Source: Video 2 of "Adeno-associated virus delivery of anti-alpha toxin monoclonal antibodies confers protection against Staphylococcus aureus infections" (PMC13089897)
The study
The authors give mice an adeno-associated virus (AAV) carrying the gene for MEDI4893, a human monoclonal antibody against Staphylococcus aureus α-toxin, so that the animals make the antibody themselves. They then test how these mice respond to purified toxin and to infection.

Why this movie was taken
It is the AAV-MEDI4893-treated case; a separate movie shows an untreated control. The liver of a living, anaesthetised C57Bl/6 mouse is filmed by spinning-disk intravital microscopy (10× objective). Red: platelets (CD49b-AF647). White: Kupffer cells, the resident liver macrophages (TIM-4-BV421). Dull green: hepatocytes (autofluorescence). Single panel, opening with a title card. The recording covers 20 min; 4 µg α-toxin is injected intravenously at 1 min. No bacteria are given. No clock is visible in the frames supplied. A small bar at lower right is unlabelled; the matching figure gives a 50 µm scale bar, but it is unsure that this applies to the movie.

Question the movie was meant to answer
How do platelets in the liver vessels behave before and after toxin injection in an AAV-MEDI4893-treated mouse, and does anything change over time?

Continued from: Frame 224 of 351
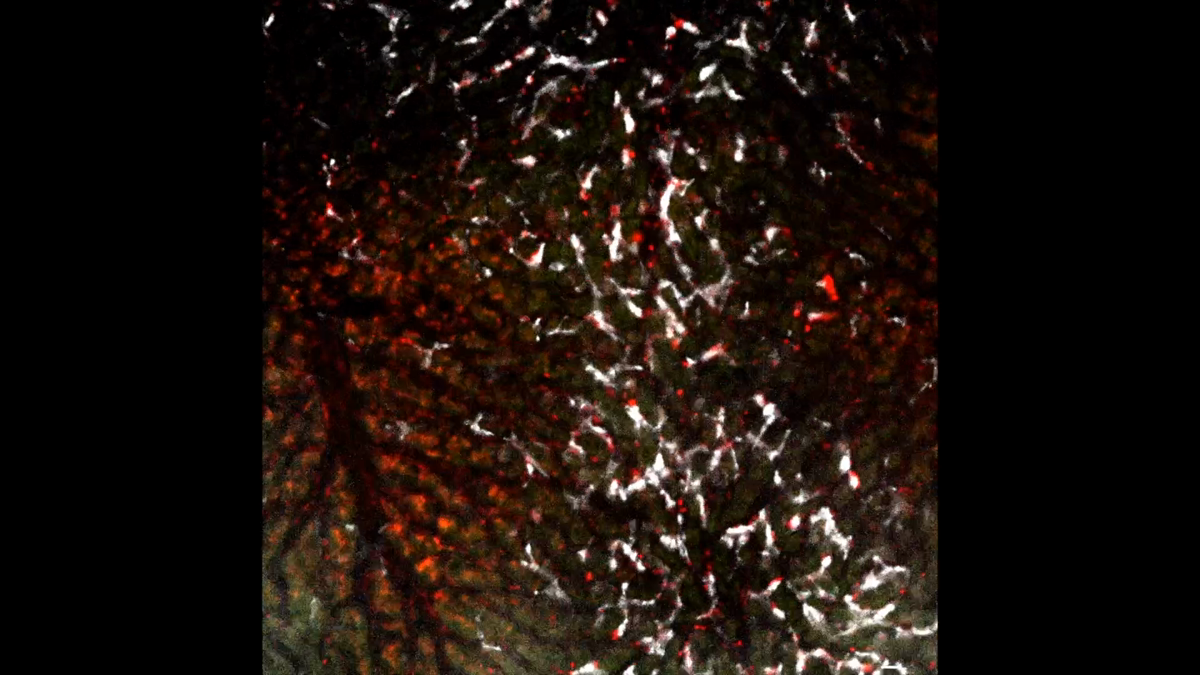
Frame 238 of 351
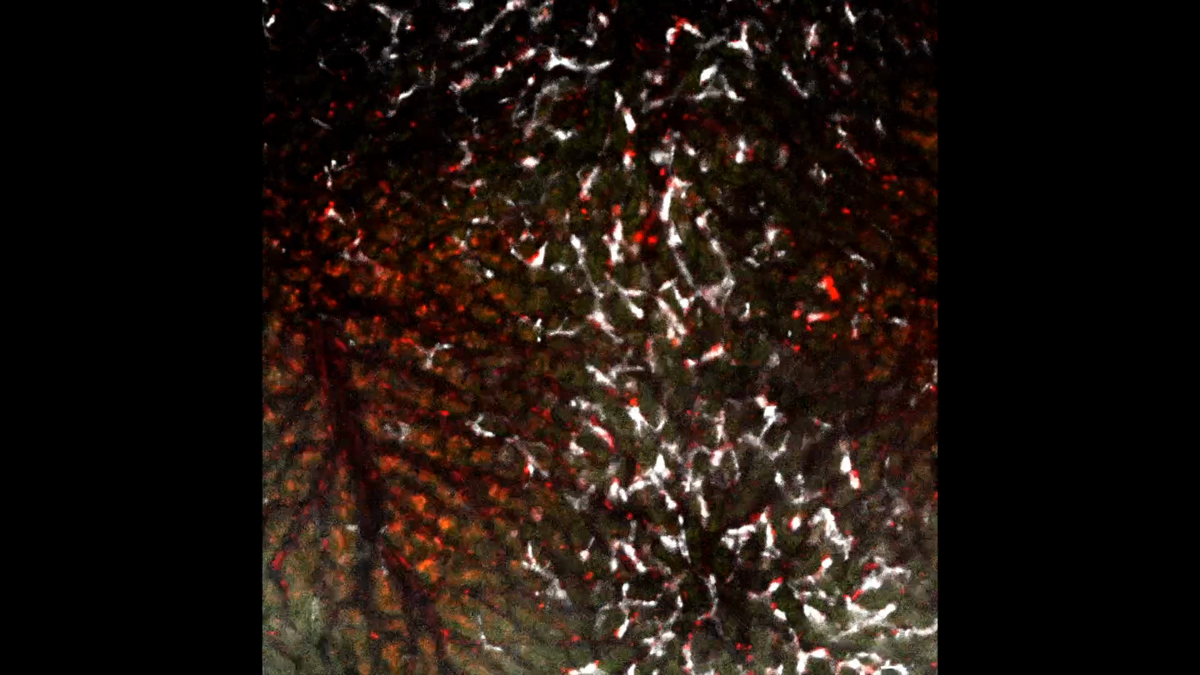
Platelet flow through the central venule continues its alternation, and most of the beads seen in the previous frame have moved on. The venule carries a faint CD49b haze for most of the interval, shows separate compact bodies for one frame past the middle, then ends with long streaks along it and its feeding sinusoids. Such a quick reversal is better explained by blood briefly slowing, so that passing platelets are caught as dots rather than smears, than by lasting aggregates, although small clusters washing through remain possible.

In the lower vessel of the Kupffer-rich region the beads are largely gone early on. In the upper vessel, one compact body holds its place throughout and has a neighbour by the end, so a platelet or small cluster is probably attached there, without clear growth.

Platelets at many Kupffer cells and the two largest patches persist without enlarging. About nine minutes after toxin, the untreated control already has large CD49b masses in its vessels and about four times its lowest cover, so limited adhesion with open flow here is now a meaningful contrast, consistent with neutralised toxin.

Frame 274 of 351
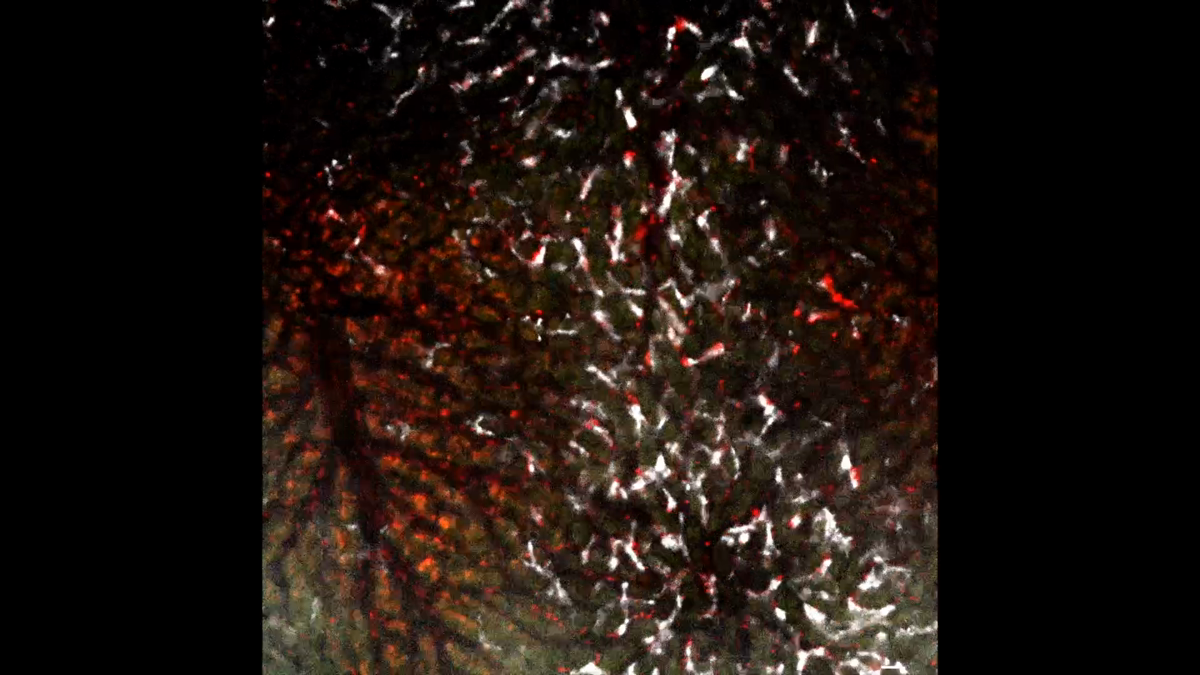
Platelets held in the sinusoids are rearranging at a few sites, while flow past them continues and nothing blocks the vessels. In the upper vessel of the Kupffer-rich region, the attached CD49b body loses its neighbour early and broadens by about half toward the middle of the interval, so it probably gathers platelets. It then stretches and fades to a diffuse patch, so platelets there are probably loosening or leaving.

One of the two largest patches, which caps a Kupffer cell, now lengthens by about half: it narrows and, by the current frame, trails a beaded tail along its sinusoid. Its total CD49b signal hardly changes, which fits spreading of the existing cluster, or crawling of a CD49b-bearing NK cell, better than newly caught platelets. A spot at the end of another Kupffer cell roughly triples in area, suggesting limited local adhesion.

The central venule still alternates between haze and separate bodies, consistent with fluctuating flow. Thin Kupffer processes fade while their cell bodies stay in place, probably a focus shift. This modest adhesion remains compatible with toxin neutralisation, although the lengthened patch needs following.

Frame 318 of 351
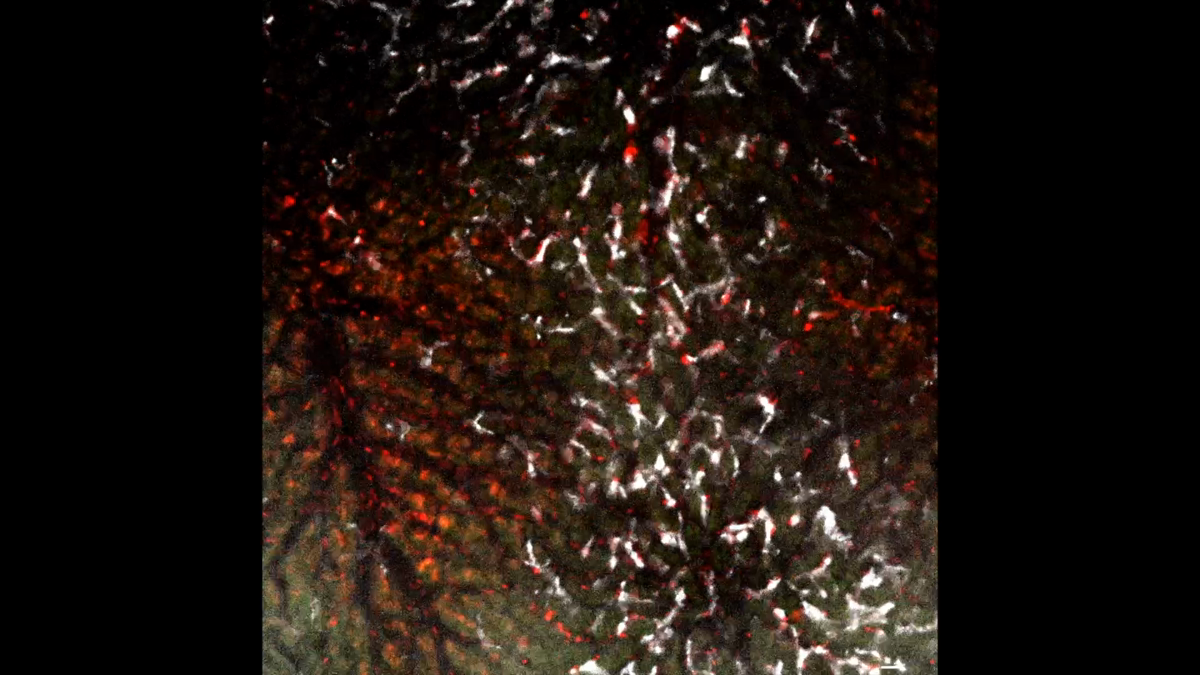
Platelets gather into a few local clusters that grow, hold or let go over this stretch, but the liver still shows no general aggregation. A body of CD49b lodges in the lower vessel of the Kupffer-rich region soon after the start, stays for about a minute and a half and then disappears between one frame and the next, so a small cluster was probably held there and released whole or broke up quickly. In the upper vessel the faded body becomes compact again and then dwindles.

At Kupffer cells, the spot noted last time grows by about a quarter and levels off. A cluster at another Kupffer cell, higher in the field, enlarges about two and a half times, mostly in the second half, back to roughly the size it had when filming began. Platelets on a third build up midway and then shrink, so adhesion there is reversible.

The lengthened patch stretches to about twice its original length, then thins, without gaining total signal. That fits a cluster drawn out by flow, or perhaps a CD49b-bearing NK cell crawling. Streaks along the central venule show blood still draining, and a short platelet string appears late in a sinusoid nearby. Local clusters with open flow remain compatible with neutralised toxin, though some residual toxin effect cannot be excluded.

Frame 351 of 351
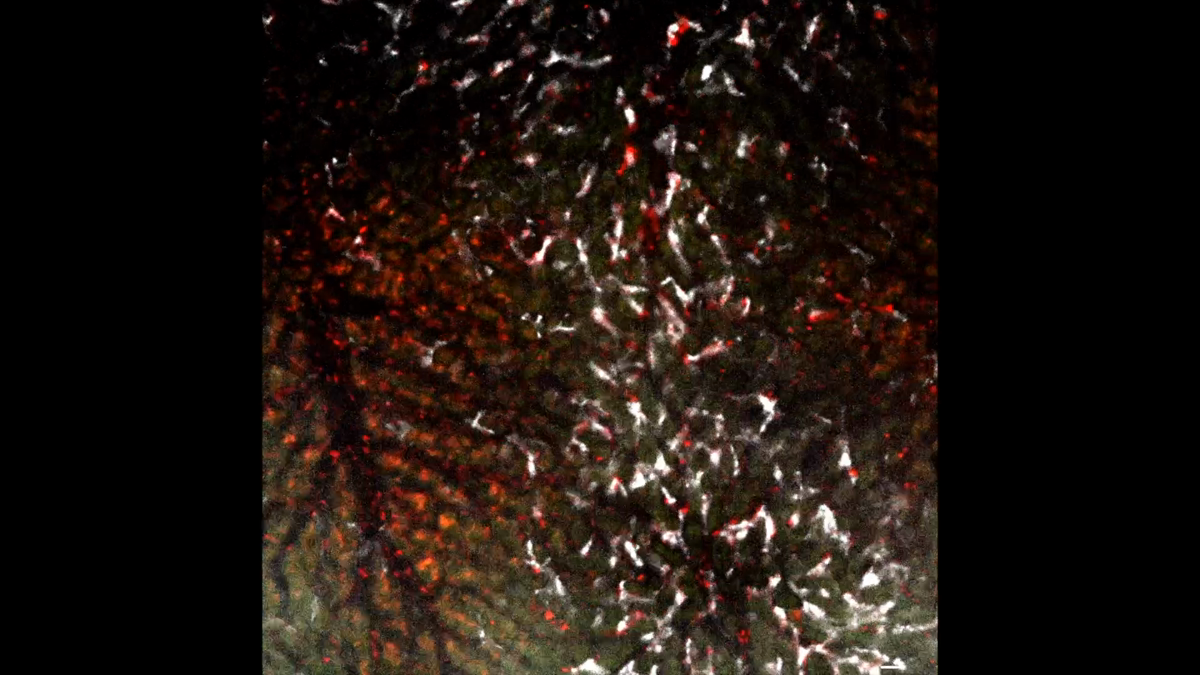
Most platelet clusters loosen over this last stretch instead of consolidating into plugs. The lengthened CD49b strand breaks early into separate spots and patches along its sinusoid and loses about a third of its signal. One crawling cell would not scatter like this, so my NK-cell alternative now looks unlikely and a loosely held platelet cluster fits better. The body in the upper vessel fades away, and the short string near the venule dwindles to a few spots.

Adhesion at Kupffer cells is mixed. The cluster higher in the field enlarges further before ending drawn out with a tail, probably pulled by flow or shedding platelets, while the one noted earlier at another Kupffer cell shrinks by half. Platelets also line up along the edge of a Kupffer cell beside the lower vessel, forming a nearly continuous rim for under a minute before it thins.

The central venule switches again between streaks, haze and discrete CD49b bodies. The last frame shows bodies and cannot be followed, so small circulating aggregates remain possible. No vessel-filling plugs appear by the end, whereas the untreated control finishes with broad CD49b masses filling many vessels. That contrast supports MEDI4893 neutralising the toxin, though it compares one mouse with one mouse.

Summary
Blood drains through liver sinusoids toward a central venule. Kupffer cells within these vessels hold some platelets while most flow past. The title card ends at frame 120. If frames 121–351 span 20 min evenly (about 5 s each), toxin arrived near frame 133. Frame 219 is one dim frame, with no sign of a break in the recording.

- Frames 121–132 (about 0–1 min): platelets already sit on Kupffer cells and in larger patches against them. At 132, compact venule bodies appear for one frame, probably before injection.
- Frames 132–219 (about 1–8.5 min): haze and streaks alternate in the venule. Platelets attach and release at single sites.
- Frames 220–238 (about 8.5–10 min): beads appear in two vessels, then mostly clear.
- Frames 238–318 (about 10–17 min): one patch lengthens. One body is held in a vessel for about 1.5 min and vanishes; a Kupffer-associated cluster regrows.
- Frames 318–351 (about 17–20 min): the lengthened patch breaks up, and a platelet rim forms briefly along one Kupffer cell.

Bright CD49b area falls by about half overall, partly perhaps from fading label. In the untreated control it also falls at first, then rises about ninefold from its lowest value, with large vessel-filling masses from about 9 min.

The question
Before toxin, platelets flow past or sit on Kupffer cells; afterwards they show limited, mostly reversible adhesion, and no sustained, widespread aggregation develops (frames 163, 219, 238, 351). Some change does occur: small clusters form, grow and let go, chiefly after about 10 min. Small circulating aggregates cannot be excluded.

Compared with the control, this supports MEDI4893 neutralising the toxin. Limits are one mouse per movie, about a minute of baseline, and no injection mark here. A control AAV and a vehicle injection would show what the antibody and the injection each contribute.

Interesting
1. The venule repeatedly shows discrete CD49b bodies for a frame or two (132, 137, 200, 233, 294, 351), otherwise haze or streaks. Because it begins before the likely injection, brief changes in flow or blur are the likelier cause than toxin-induced aggregates. The switching is clear; its cause is not. Faster imaging with a plasma dye, plus vehicle injection, would help.

2. One long-lived patch capping a Kupffer cell stretches to about twice its length (from about 253 to 301) without gaining signal, then fragments. It may be a loosely bound cluster pulled apart by flow. I am moderately sure, since CD49b also marks NK cells. A platelet-specific label such as GPIbβ, an NK marker and fibrin staining would test this.

3. Lasting CD49b favours Kupffer cells: in their dense region about 35–40% of it lies against them, against about 15–25% expected by chance, from baseline to the end. One site held a cluster at the start, lost most of it and rebuilt it after about frame 300. Particular macrophages or local flow may favour adhesion, or residual toxin may contribute. The cause is speculative. Compare the same cells during a long baseline, after vehicle and after toxin, with or without GPIb blockade.

